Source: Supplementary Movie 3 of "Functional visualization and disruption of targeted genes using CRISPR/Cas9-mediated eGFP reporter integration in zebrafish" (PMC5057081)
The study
The authors use CRISPR/Cas9 to insert an eGFP reporter with an hsp70 promoter (Mbait-hs-eGFP) into chosen zebrafish genes, pax2a and the uncharacterized epdr1, and examine reporter expression and the phenotypes of fish carrying the insertion on one or both alleles.

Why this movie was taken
It is a behavioural test of a homozygous Tg[epdr1-hs:eGFP] embryo at 2 days post-fertilization (insertion in both epdr1 alleles). The embryo is mounted in 1.2% low melting point agarose under E3 medium, with head and tail freed from the agarose, and its head is touched with a needle. Single colour view from a stereo microscope with a CCD camera; eGFP is not being imaged. Stated recording rate 12.5 frames per second (80 ms per frame); no clock is printed. Scale bar 1 mm.

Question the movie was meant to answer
How, if at all, does an embryo of this genotype respond to touch on the head?

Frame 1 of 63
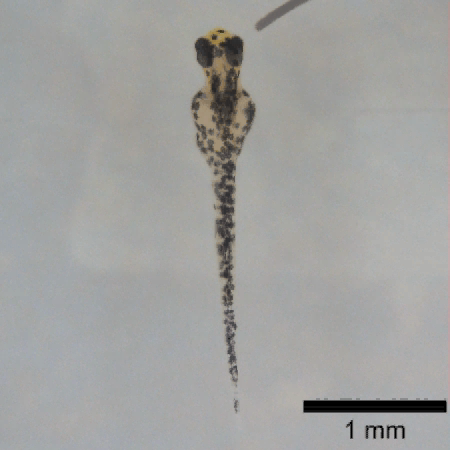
The embryo is at rest, and its touch-escape circuit has not yet been challenged: the body axis lies nearly straight and the needle waits just off the head, beside one eye, without visible contact. In this dorsal view, the pigmented eyes, the melanophores along the back and over the yolk, and the long slender tail show a well-formed body plan with no gross defect, though this view cannot assess nerve or muscle.

From other work in zebrafish, touch to the head excites trigeminal sensory neurons whose free endings branch in the skin. They drive hindbrain reticulospinal neurons, including the Mauthner cell, whose axon crosses the midline and excites motor neurons on the opposite side. Trunk muscle there contracts while the touched side is inhibited, bending the body away; alternating contractions then drive swimming. By 2 days this pathway normally works. The first bend takes only some 10–20 ms, so 80 ms frames may catch its result rather than its course.

The test asks whether the pathway works with the reporter inserted in both epdr1 alleles. A failure could lie in sensation, central relay, motor output or muscle, and behaviour alone would not separate these. The straight tail is simply the baseline; stillness before touch is no evidence of a deficit.

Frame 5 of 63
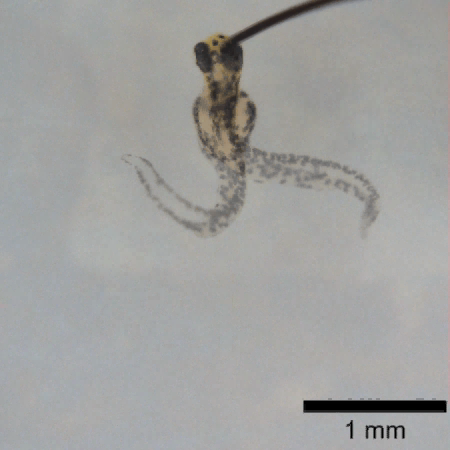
The touch has triggered an active escape response: the tail throws a deep bend to the side opposite the needle, then a large one back toward the touched side. Because this frame blends successive moments, the two faint tails are one tail at two times. The needle reaches the head beside the eye, and the first bend appears roughly one or two frames (80–160 ms) later, too coarse a measure for true latency.

The direction fits a crossed command exciting trunk motor neurons opposite the touch, probably through Mauthner or related reticulospinal cells, though an earlier bend could have been missed. The reversal implies that spinal circuits then switch contraction to the other side. The trunk stays nearly in place while the tail sweeps widely, so muscle rather than the needle's push must power it. In both bends the melanophore stripes separate, so the tail also rolls and turns a flank toward us; unequal pull by dorsal and ventral muscle, or drag, could twist it.

In this presumed homozygote, touch sensation, central relay, motor output and muscle are therefore all at least functional. Subtle changes in speed or threshold, and how long swimming lasts, remain untested.

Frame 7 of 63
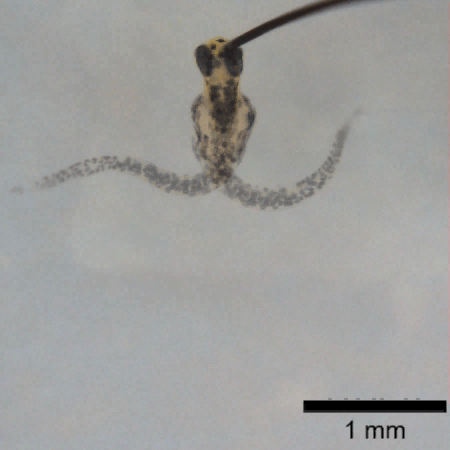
The escape has moved from its opening bends into swimming-like movement: the tail is thrown again to both sides while the head and yolk stay nearly in place in the agarose. The touched-side bend carries over into the next frame, supporting the earlier order of opposite side first, then reversal. The current frame again blends two moments. In one, the tail curls toward the needle side; in the other it reaches across to the opposite side in an S, the base curving one way and the rear the other.

That S suggests a bending wave running down the tail, as expected if segments contract in sequence, although drag on the flexible tip could add to it. In other zebrafish work, descending excitatory spinal interneurons drive each side's motor neurons while commissural inhibition silences the opposite side; probably the same happens here. The needle still touches the head, so continued stimulation could be prolonging the movement. At 80 ms, beats may be missed, so frequency cannot be measured.

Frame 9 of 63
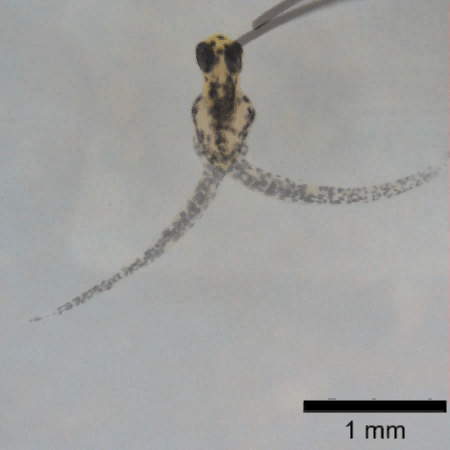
The embryo keeps swimming, with its tail thrown once more to the touched side and then back to the opposite side. Poses carried over between the blended frames give the order: curl toward the needle, S-shape away, broad sweep toward it, then a shallower bend away. This strengthens the case that the spinal cord repeatedly switches the contracting side, though cycles missed between samples could make successive poses look like single strokes.

The needle is now being withdrawn, appearing both at the edge of the head and clear of it. The latest bend probably falls as contact ends, since the preceding sweep was already present with the needle still on the head. Some movement may therefore outlast the stimulus, as it does in other zebrafish, where spinal rhythm-generating circuits sustain swimming after a brief touch; later frames must test this.

The shallower bend could mean waning motor drive, or simply a different phase of the stroke. Fatigue or weakness cannot be inferred from it.

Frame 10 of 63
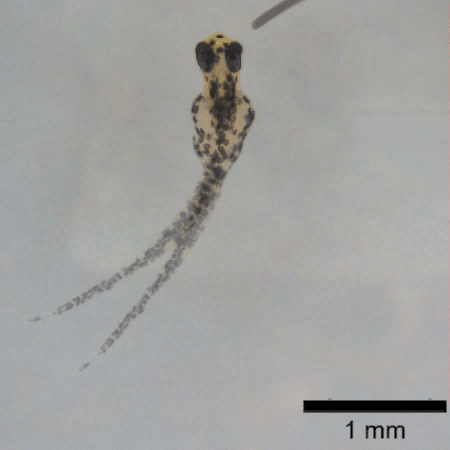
The large tail sweeps have given way to a small shift, so the swimming episode is probably winding down. The bend away from the touched side carries over from the previous frame, and in the newer pose the rear tail has swung part of the way back toward the midline, while the tail base has hardly moved and stays bent to the opposite side.

The needle is clear of the head in both blended moments. This confirms that the shallower bend coincided with lost contact, and the return that follows happens without touch. That return need not be driven, however: as motor neurons on the bent side fall quiet, their muscle would relax, and body stiffness and water drag could carry the tail back. Weak contraction on the touched side would look similar, and a fast full cycle could be missed between samples.

A further large sweep would show that spinal rhythm persists without touch; a tail settling here would suggest that motor drive has ended.

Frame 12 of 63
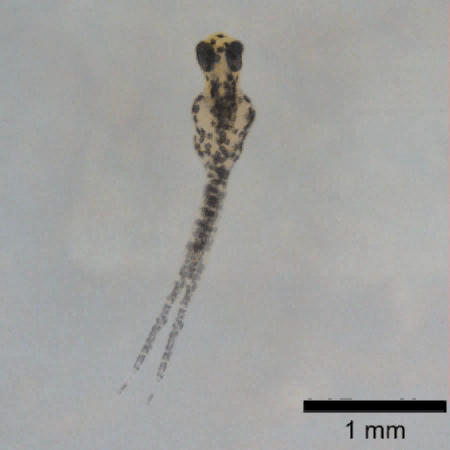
The embryo has stopped swimming, and its tail is drifting back toward the midline. Poses shared between the blended frames give one unbroken path: the tip moves about 0.5 mm, then 0.3, then 0.2, always toward the touched side and without a reversal, while the tail base also straightens. So smooth a course makes hidden full beats unlikely.

Slowing as the bend shrinks is what a flexible body should do when muscle on the bent side relaxes: its elasticity pulls it straight while water drag damps the motion, so no opposing contraction is needed. Motor neurons on the bent side that fall silent gradually could also pace the return, and weak contraction on the touched side is not excluded.

The needle has left the view and no large sweep has followed, so the frames do not show rhythmic swimming persisting after contact. Losing touch may have ended the spinal rhythm, or the episode may have run its course; the near-coincidence cannot separate these.

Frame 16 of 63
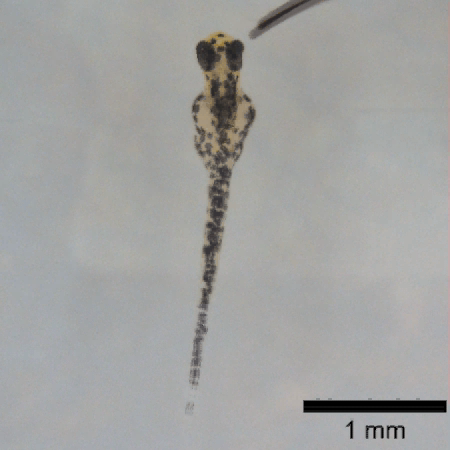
The embryo has come to rest, and its escape circuit faces a second test. The tail finishes its return without overshooting or reversing: its tip moves about 0.1 mm in each of two steps toward the touched side, then shifts by only 0.02 mm or less per frame. This supports a passive return as motor drive to the bent side falls away, with water drag damping the recoil; weak contraction on the touched side is still possible. The slight remaining slant toward the opposite side is probably resting posture, though low residual muscle tone could contribute.

The needle has come back beside the same eye, leaving a narrow gap, and the tail stays quiet. So far, its approach has triggered no visible escape, which fits the first response having needed contact. In other zebrafish work, visual responses emerge mostly after about 3 days, so sight probably contributes little here. A new bend at contact would show that the pathway can be excited again within about a second.

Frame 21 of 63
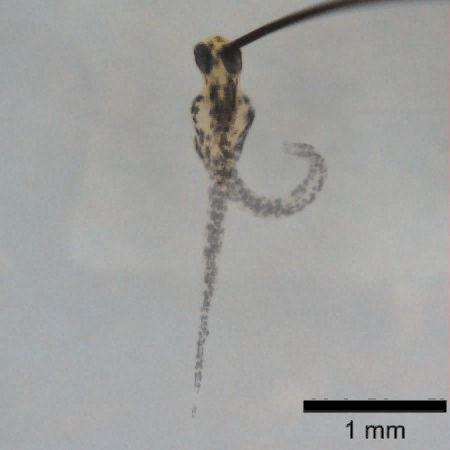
The embryo has launched a second escape, about a second after its last large bend, so the touch-to-muscle pathway has recovered enough to be excited again. Within a single sampling step the tail goes from rest to a tight curl with its tip turned back toward the body. So deep a bend needs strong contraction along much of the touched side's tail muscle while the opposite side lengthens.

This bend is toward the needle, unlike the first one seen after the earlier touch. A faster initial bend away, driven by a crossed command, may have fallen between samples, leaving only the counterbend. Alternatively, the needle, now reaching past the eye toward the midline, may have excited sensory endings on both sides or a different descending command.

The needle overlaps the eye for about three frames (roughly 240 ms) before any bend. That need not be a slow reflex: from above, the needle could pass over the eye before touching skin, or light contact could stay below threshold.

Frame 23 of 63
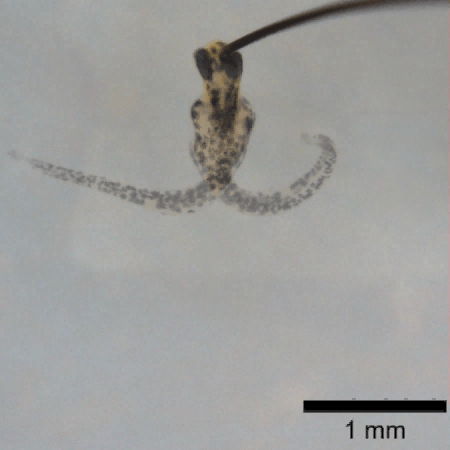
The second escape has become alternating, swimming-like movement, so the spinal circuits have re-engaged both sides within about a second of the first episode. Poses shared between blended frames give the order: the tight curl toward the needle, a broad sweep to the opposite side, then a slightly more open curl back toward the needle. The more open curl may be only another stroke phase, not fatigue.

In the opposite-side sweep, the bend is concentrated near the tail base while the rear is straighter; in the curls it extends toward the tip. Front segments contracting before rear ones could produce this difference, as could water drag on the flexible tail.

In other work, 2-day embryos beat their tails roughly 30 times a second, so whole cycles probably fall between samples. The sequence therefore cannot show whether an unseen bend away came first. The needle remains on the head, which shifts slightly tailward, perhaps through its push or swimming recoil, so continued touch may be sustaining the drive.

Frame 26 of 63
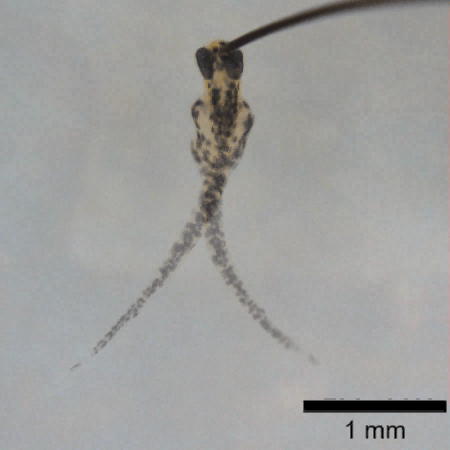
The embryo is still alternating sides, but its bends are getting shallower, so the second swimming episode is probably weakening. Poses carried over between blended frames give the order: the curl toward the needle, an equally deep curl to the opposite side with the tip hooked toward the head, a moderate bend toward the needle, then a bend away with the rear tail nearly straight.

The opposite-side curl shows that muscle on that side can also bend the tail to its tip, so the straighter rear noted earlier reflects stroke phase rather than one-sided weakness.

Unlike the first episode, this decline begins with the needle still on the head. Steady contact therefore may not sustain full drive, perhaps because touch neurons adapt or spinal rhythm runs down by itself; escape commonly gives way to gentler swimming in other zebrafish work. Sampling of different stroke phases could mimic the decline, so a settled tail under continued contact would be stronger evidence.

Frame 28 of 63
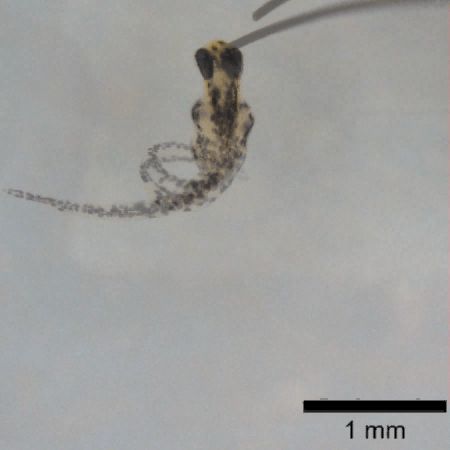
The embryo is still escaping vigorously, so the shallower bends I read as a probable weakening were more likely a passing stroke phase or a brief lull. Three successive poses bend to the side opposite the needle, each deeper than the last: a shallow slant, a broad sweep, then a tight curl that brings the rear tail back against the trunk. That curl needs strong contraction along most of the opposite-side muscle, rivalling the earlier touched-side curl and arguing against a one-sided motor deficit or marked fatigue.

This could be one bend building over about 160 ms, or sampled phases of faster beats with reversals missed between them. The broad sweep occurs with the needle still on the head, while the curl probably goes with its withdrawal. Continued contact may therefore have renewed the descending drive, and release of the skin may have added to it, though spinal rhythm could also be varying by itself. Large sweeps after this point would show movement outlasting contact.

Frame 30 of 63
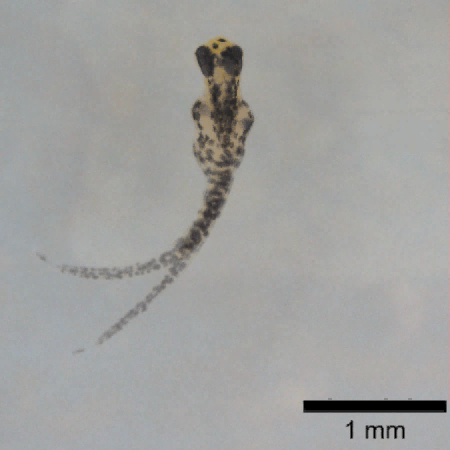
The second swimming episode is probably ending: the tail unwinds from its tight curl toward the midline without a visible new bend to the touched side. Poses shared between the blended frames run from curl to open arc to shallower slant. The tip moves well over 1 mm in the first step and about 0.7 mm in the second, so the return is slowing. The front of the tail straightens mainly in the first step; in the second it barely moves while the rear unbends.

As after the first touch, this fits motor drive to the opposite side falling away, with elastic recoil slowed by drag. Touched-side muscle could be helping, and a fast beat might be missed.

The curl carries over with the needle clear of the head, confirming that this deep bend was present after contact was lost. It may have begun during contact, so persistent rhythm is unproven. Both episodes fade near needle removal, suggesting that touch helps sustain drive, though each could simply have run its course.

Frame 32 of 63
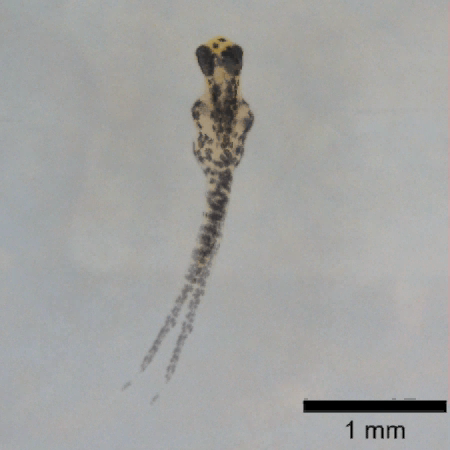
The embryo has stopped beating its tail, which is relaxing toward the midline much as it did after the first touch. Shared poses in the blended frames show the tip moving about 0.7 mm, then 0.4, then 0.2, always toward the touched side and without reversal; the front of the tail straightens too.

Each step is a little over half the last, a similar but somewhat steeper slowing than in the first return, where each early step was about two-thirds of the one before. Slowing of this kind is what an elastic body gives when drag dominates and muscle on the bent side goes slack, so a largely passive return remains likely. The same body recoiling purely passively might be expected to slow at one rate, however, so motor neurons winding down at different speeds, or the deeper starting curl, could explain the difference. In other work, an active half-beat at this age lasts about 15–20 ms, whereas this return spans hundreds; weak touched-side tone could still help.

No large sweep has followed needle removal, so neither episode shows rhythmic swimming clearly outlasting contact. In this presumed homozygote, two responses have now both started and ended cleanly.

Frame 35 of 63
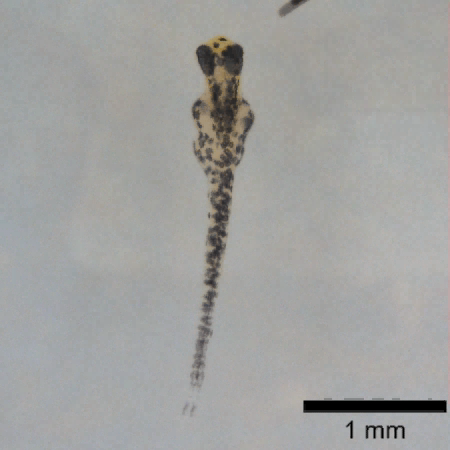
The embryo is almost back at rest, ready for a third challenge: motor output has fallen too low to bend the tail noticeably, and the touched side has made no counterbeat. The tail tip moves another 0.2 mm or so toward that side, then only about 0.05 mm per frame, without overshoot. The body keeps nearly the same slight slant toward the opposite side as after the first episode, which supports a resting posture rather than leftover contraction.

The even slowing I described does not hold: two similar 0.2 mm steps are followed by a sharp drop. Passive recoil is still likely, but motor neurons shutting off unevenly, or uneven frame timing, could also explain this, so the pattern of steps is weaker evidence than I claimed.

The needle has returned ahead of the same eye, roughly 0.3–0.4 mm from the head, and no new bend has followed. This again fits a response needing contact. A touch now would test recovery after a shorter rest, well under a second since the last deep curl.

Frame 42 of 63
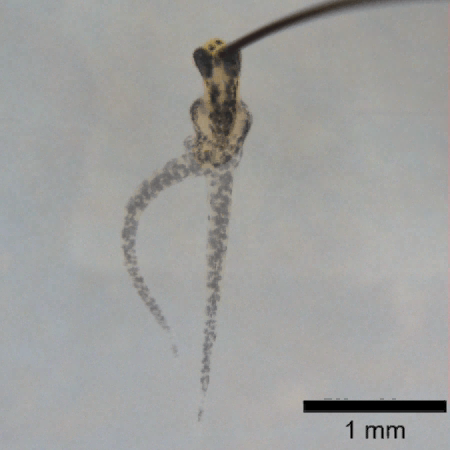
The embryo has launched a third escape, so its touch circuit can be excited again about 1.1 s after the last deep curl; that is similar to the rest before the second escape, not shorter as I predicted. As then, the needle overlaps the eye for about three frames with the tail still, and the bend comes as the tip advances toward the midline. This probably reflects stronger or true skin contact crossing sensory threshold, rather than slow conduction, though the view from above cannot show contact depth.

In the newer pose, the tail base bends sharply to the side opposite the needle, as a crossed command would produce, but the rear curves the other way, back toward the midline. Drag could leave a flexible tail trailing behind a fast base. Alternatively, a touched-side contraction may have already travelled down the tail, making this a later half-beat whose predecessor was missed. The side of the true first bend therefore stays uncertain.

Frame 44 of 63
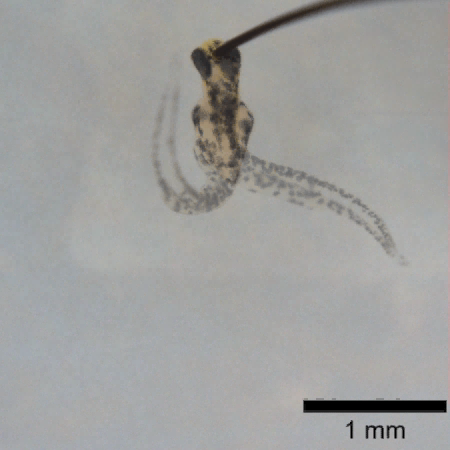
The third escape has built into a full response: the opposite-side bend becomes a deep curl, then the tail is thrown broadly to the touched side while the needle stays on the head. Poses shared between blended frames give that order. The S-shaped bend at the tail base is followed one sampling step later by a curl that brings the rear tail alongside the trunk, almost level with the eyes. Contraction that starts near the base and spreads tailward would do this, favouring my earlier idea of a first bend away with the rear trailing through drag, though whole beats could be missed between samples.

The tail also rolls as it bends, as it did in the opening bends of the first escape and in the deep opposite-side curls of the second: its melanophore stripes separate as if the flank now faces us, and the yolk and head tilt a little. Because the roll recurs with strong bends, it probably belongs to vigorous bending itself. Unequal pull by dorsal and ventral muscle may twist the body, but drag or the needle's push could contribute. Bends this deep on both sides, in a third trial, argue against marked motor fatigue.

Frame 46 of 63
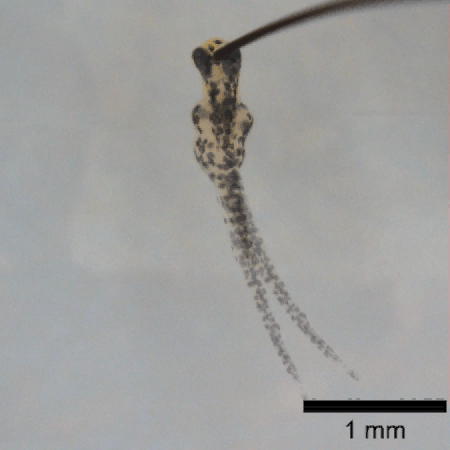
The third escape appears to be winding down while the needle is still on the head: the tail swings back from its broad touched-side bend toward the midline, with no visible new bend to the opposite side. Poses shared between the blended frames show the tip moving about 0.9 mm, then 0.4 mm. That slowing resembles the earlier returns, but now starts from the touched side. Muscle on either side can therefore probably let go cleanly, leaving elastic recoil and drag to straighten the tail, although opposite-side contraction could help.

The roll has also reversed, with the tail's melanophores again seen from above and the yolk level, as expected if twisting forces fade with the bend.

Because contact persists, this weakens my suggestion that touch sustains the drive. Touch neurons may adapt to steady pressure, or the spinal rhythm may run down by itself. The second episode revived after a similar lull, however, so only a settled tail under contact would confirm this.

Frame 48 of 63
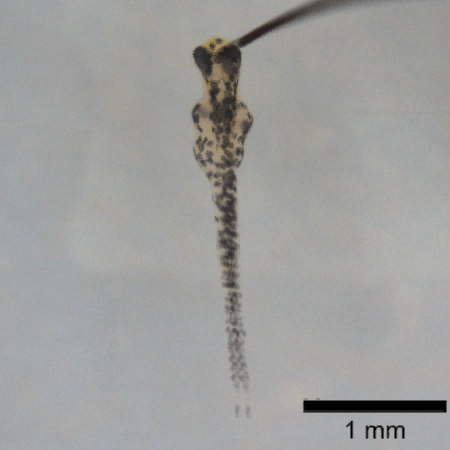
The embryo's third escape has ended, and its tail has almost settled near the midline without a visible bend to the opposite side. The tail was nearly straight with the needle still on the head, so large movements can stop without loss of touch. This answers the test I set and weakens the idea that touch sustains the drive; sensory adaptation or a spinal rhythm running down is now likelier. The needle draws off the eye only during the last small shift, though contact pressure could have fallen earlier.

The tip moves about 0.4 mm in each of two steps, then only about 0.07 mm. An elastic return against drag should slow more evenly, so fading touched-side drive, a brief opposite-side contraction or uneven frame timing may contribute.

The tail now slants slightly toward the touched side, whereas earlier returns ended slanting the other way. My reading of that slant as a fixed resting posture is therefore less secure: incomplete recoil or residual tone on the last-bent side could explain both.

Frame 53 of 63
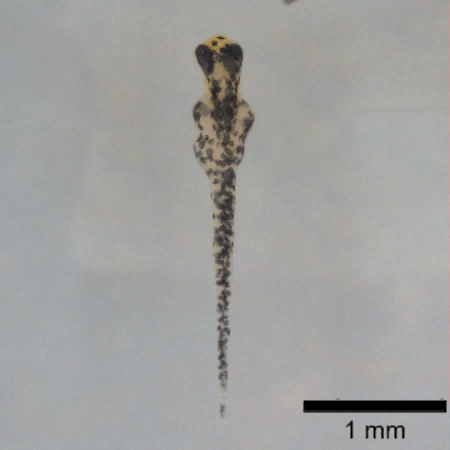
The embryo is at rest after its third escape, and its tail relaxes almost fully straight. The tip creeps toward the opposite side by about 0.05 mm, then by roughly 0.02 mm or less per frame, with no overshoot or counterbeat. This slow tail to the return probably reflects residual muscle tone fading on the touched side, or slow viscoelastic recoil of the body after the faster swing. The touched-side slant I noted has thus nearly gone, so it was incomplete recoil or tone rather than a fixed posture.

The needle leaves the head and no new bend follows. Release of the skin therefore does not by itself trigger movement here, which weakens my suggestion that it boosted the second escape, although the circuit could have been less excitable this time. The head shifts forward only slightly, as if freed from the needle's pressure.

The needle is just re-entering ahead of the touched-side eye, still well clear of it, and the tail remains quiet.

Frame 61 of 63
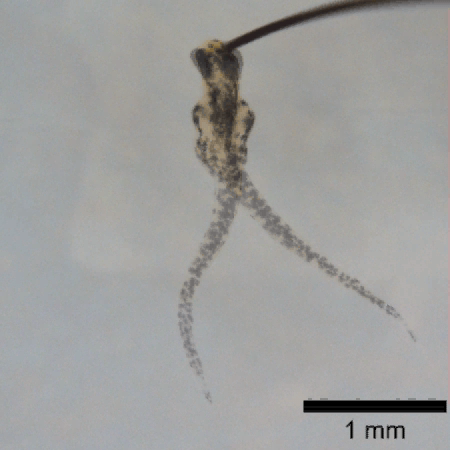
The embryo has launched a fourth escape, about 1.2 s after its last large bend, so its touch pathway still recovers readily. The tail stays straight as the needle nears and then reaches the eye's edge. It bends only as the needle moves onto the head, roughly one or two frames after apparent contact and with less delay than in the second and third trials. That difference may reflect where and how firmly the skin was touched.

The blended poses run from straight to a bend toward the opposite side, then to a broad touched-side sweep. In the first bend the middle of the tail has moved about 0.25 mm, but the tip only about 0.1 mm, as if caught early with the rear lagging through drag. This strengthens the case for a crossed command producing an initial bend away, although a missed earlier beat remains possible. The reversal shows the other side's muscle being recruited.

Across four trials, all with the needle beside the same eye, this presumed homozygote responds repeatedly and bends its tail to both sides, with no obvious touch or motor deficit.

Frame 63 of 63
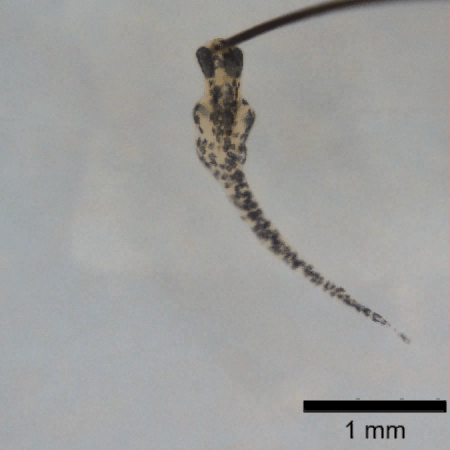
The embryo ends the movie in mid-response, its tail still bent broadly to the touched side while the needle stays on the head. The two poses of the sweep differ little: the middle of the tail moves back toward the midline by about 0.1 mm and the tip by only about 0.05 mm, far less than the first steps of earlier returns. Touched-side muscle may therefore still be holding the bend, with recoil just beginning, though a fast beat between samples could have brought the tail back to almost the same place. The final frame repeats the later pose, so it does not show continued holding, and how this episode ends is unknown.

Touch was tested beside one eye only. In this presumed homozygote, four touches gave four strong escapes, so two insertion-bearing epdr1 alleles do not abolish the response. Subtle differences need the wild-type and heterozygous movies, and behaviour cannot show whether the insertion removes epdr1 function.

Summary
Touch on the head most likely excites trigeminal endings in the skin, which drive hindbrain reticulospinal neurons whose crossed axons excite motor neurons on the other side (PMC4904276), and then spinal circuits that contract trunk muscle on alternating sides. This pathway is known from other zebrafish work; the movie shows only its output. The embryo rests at 0 s, then answers a touch beside one eye at about 0.3 s with deep bends to both sides. Large sweeps end by about 0.7 s, and the tail drifts back toward the midline without visible counterbeats. A second escape starts at about 1.6 s, shows shallower bends for a couple of samples, then a tight curl at about 2.2 s, and is fading by 2.5 s. A third starts at about 3.3 s, includes deep bends on both sides and body roll at 3.4 s, and nearly settles by 3.8 s. A fourth is under way at 4.8 s and unfinished when the movie ends near 5 s. The circuit thus recovers within about a second. Individual beats are undersampled.

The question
The embryo responds to head touch with vigorous tail bends to both sides in all four trials (frames 4–9, 21–28, 42–44 and 60–63), and comes to rest after the first three (frames 16, 35 and 53). The movie answers clearly whether it responds: sensation, central relay, motor output and muscle all work well enough for escape. It answers only partly how. At 80 ms per frame, with each frame blending two moments, true latency and beat frequency are lost. The first sampled bend is away from the needle in three trials (frames 4, 42 and 60) and toward it in one (frame 21), where an earlier bend could have been missed. The companion movies, presumed from file order to be wild type and heterozygote, also show deep bends to both sides after touch, so no gross loss of response is apparent. One embryo per genotype, touched by hand, cannot exclude subtle defects. Genotype comes from the background.

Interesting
1. The third episode nearly stops with the needle still on the head (frames 46–48), and the companion heterozygote's second response also settles under the needle (its frames 41–44). Touch neurons may adapt, or spinal rhythm may run down by itself. The three completed episodes here show large bends for only about half a second, whereas bursts of a few seconds are usual at this age (PMC13642170); restraint in agarose may shorten them. The deep bend late in the second episode may be a revival, through renewed pressure or release, or just another sampled stroke. Confidence is moderate that contact alone does not sustain swimming, low on the cause. Force-controlled touch with trigeminal calcium imaging and motor nerve recording would help.

2. The tail returns slowly, over hundreds of milliseconds, without overshoot (frames 10–16 and 30–35), as it does in the companion heterozygote (its frames 14–16). Elastic recoil against drag is likely, but the two returns here do not slow at quite the same rate, so fading muscle tone could help to pace them. Confidence is moderate. Muscle recordings during the return, or releasing bent, paralysed embryos, would separate these.

3. The tail rolls during deep bends in the first three escapes (frames 4–5, 24, 28 and 43–44). The companion embryos' tails roll too, so this probably accompanies vigorous bending rather than the insertion. Dorsal and ventral muscle may be pulling unequally, but drag or needle push could also twist the tail. Confidence is high in the roll, low on cause. High-speed dorsal and side views with muscle calcium imaging would test it.

